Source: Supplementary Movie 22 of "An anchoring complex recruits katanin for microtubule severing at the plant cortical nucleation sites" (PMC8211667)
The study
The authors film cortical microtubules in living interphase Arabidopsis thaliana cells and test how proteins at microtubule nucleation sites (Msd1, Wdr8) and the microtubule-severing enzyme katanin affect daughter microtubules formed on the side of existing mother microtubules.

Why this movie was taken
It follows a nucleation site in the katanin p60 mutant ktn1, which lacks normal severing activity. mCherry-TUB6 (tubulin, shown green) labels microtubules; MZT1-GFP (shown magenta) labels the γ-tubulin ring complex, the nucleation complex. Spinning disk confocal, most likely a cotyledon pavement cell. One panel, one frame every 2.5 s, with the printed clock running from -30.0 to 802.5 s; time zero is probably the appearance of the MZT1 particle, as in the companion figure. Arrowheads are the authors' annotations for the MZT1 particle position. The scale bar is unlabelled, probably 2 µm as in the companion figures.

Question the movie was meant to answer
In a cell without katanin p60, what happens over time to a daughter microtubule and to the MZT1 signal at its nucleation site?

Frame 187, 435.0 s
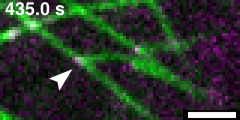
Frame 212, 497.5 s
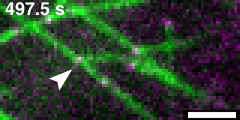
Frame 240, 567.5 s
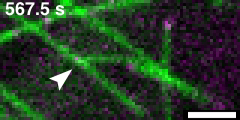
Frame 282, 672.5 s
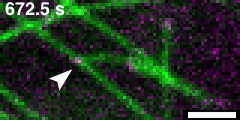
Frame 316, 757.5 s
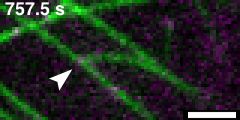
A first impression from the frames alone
An MZT1 complex outlives the microtubule it sat on and then holds a new microtubule with no visible mother. Seen: MZT1 appears at 452.5 s near the retreating end of the right-hand microtubule and stays after that microtubule is gone. Tubulin then extends from it, crosses the bundle by about 497.5 s, and the spot holds still for about five minutes. The new microtubule runs visibly steeper than the lost mother's axis, by very roughly 20-30°, which fits a branch better than regrowth of a leftover piece of the mother. Established: most cortical nucleation in plants is on existing microtubules, with a minority from apparently free cortex. Inference: the complex or its minus end may be tethered to the plasma membrane, so a mother may be needed for recruitment or activation but not for anchorage.

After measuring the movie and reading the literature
A nucleation spot stays after its microtubule vanishes
In one plant cell lacking the cutting enzyme katanin, a microtubule-nucleating complex appeared on a microtubule just before that microtubule vanished, then stayed fixed for about five minutes at the end of another short microtubule, part of which was already present in the first frames after the loss.

Limits first: this is one event in one cell. Nothing in the movie tests membrane attachment, and no one has counted how often such complexes survive.

Plant cells make most cortical microtubules on the sides of existing ones. The first reader saw a nucleation complex, marked by MZT1, that seemed to outlive its mother and then start a new microtubule from bare cortex.

The persistence is real. MZT1 is at background until f192, faint at f193 and bright at f194, while the mother is still visible; the mother is gone by f195. The spot then holds still to about 0.04 µm for some 290 s, without stage drift. It fades when its own microtubule shrinks at f314-318, the usual way such complexes are lost in this mutant (Fig. 2f).

The account of what follows needs correcting. In the three frames after the mother has gone, the far part of the stub already has near-mature brightness (47, 52, 42; null SD 8-11), while the part beside the spot is dim (19, 16, 18) and fills later. The same kind of measurement on the annotated daughter shows the expected opposite order, outward from the spot. So some polymer was very probably present when the mother was lost. The stub begins only 11-13° off the old line; the large angle comes from a later swing.

What that polymer was remains open. A surviving mother piece fits best, but only at about 40%. A daughter started moments earlier, or new growth at the spot over a fading piece, are each about 25%. Evidence against my preferred account: the near part was dim, so contact between spot and piece was not resolved; it filled about 10 s after arrival, a normal delay for nucleation; and my first estimate of growth beyond the crossing, about 3 µm/min, fell to a rough 1.6 when fitted, so timing does not settle the matter.

The complex did not need the visible mother to stay put here. Whether it was held by the membrane or by its own microtubule is untested.

The complete sequence repeated in none of four other movies. Two gave partial matches, one site each: a spot without visible mother fixed for about 1,150 s in ktn1, and a spot persisting after tubulin was lost on one side in wdr8 ktn1. Wild-type movies were only sampled by eye.

The paper plots mother-free nucleation as a small class and notes mother depolymerisation, but follows another daughter in this movie. De novo nucleation is also scored in PMC4203123. What is left is a single filmed example of a known kind.

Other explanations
B. An ordinary daughter begun on the mother just before its loss, about 25%. For: complexes usually arrive on mothers; Fig. 2c shows ktn1 nucleation times down to near 0 s; 11-13° offset. Against: MZT1 visible only 2.5-5 s before; no outward front; the paper's branch angles centre near 40° (wild type).
C. The complex nucleated a new microtubule after the mother had gone, growing over a fading left-over piece, about 25%. For: near part fills at about 462-465 s, 10-12 s after arrival, within the Fig. 2c range; later 30° change of axis. Against: far end is already passing the crossing at about 465-475 s, too soon for growth starting at 462 s at 2.6-3.2 µm/min. The first reader's stronger version, bare cortex with no left-over polymer, about 10% within or beside this.
D. Mother still running through the spot, too dim to see: under 5%; tubulin above is about 0 from f195.
E. Drift, duplicated frames or noise explains the spot: under 3%.
F. Mother lifted out of focus rather than depolymerising: about 10%, affects only how it was lost. For: gone in about 5 s, slight haze. Against: neighbours stay sharp.
Separate question: a membrane tether independent of any microtubule, about 25%, untested. The spot always has a cortical microtubule and leaves with it.

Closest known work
Nearest opened: PMC8211667 (source). Same: MT-free nucleation class, long-lived MZT1 in ktn1, loss by daughter shrinkage. Different: no complex followed through loss of its mother. PMC4203123 (opened, passages): GCP2-GFP, de novo nucleation about 4% in wild type, 23-26% in ton2; same that complexes can act without a visible mother, different in that mother loss after arrival is not followed. PMC9930161 (opened, passages): human complexes in vitro hold nucleated ends for 7-30 min, dynamic minus-end caps about 1 min; supplies a capping precedent, not plant. PMC10095862 (opened, passages): review, complexes stay on mothers in katanin mutants. PMC3212562 (opened, passages): GCP at cell edges. PMC7280788: abstract only, not opened. What is left as new: one filmed sequence of arrival, mother loss and about 5 min persistence.

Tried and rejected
Reading of 3 µm/min beyond the crossing and the resulting '17 s needed' argument: withdrawn as firm evidence after the fit. Hidden overlapping daughter before f193: no brightness step, but a short one would be missed. Earlier MZT1 at the site: none above noise; a brief spot at the crossing in f187-190 is a separate position gone by f191, though I cannot exclude that it is the same complex having left and returned. Late angle as evidence for a branch: rejected. First Movie 23 spot reading included the arrowhead and was discarded; re-measured in a check. Searches found no plant report scoring persistence after mother loss; older closed papers could not be read.

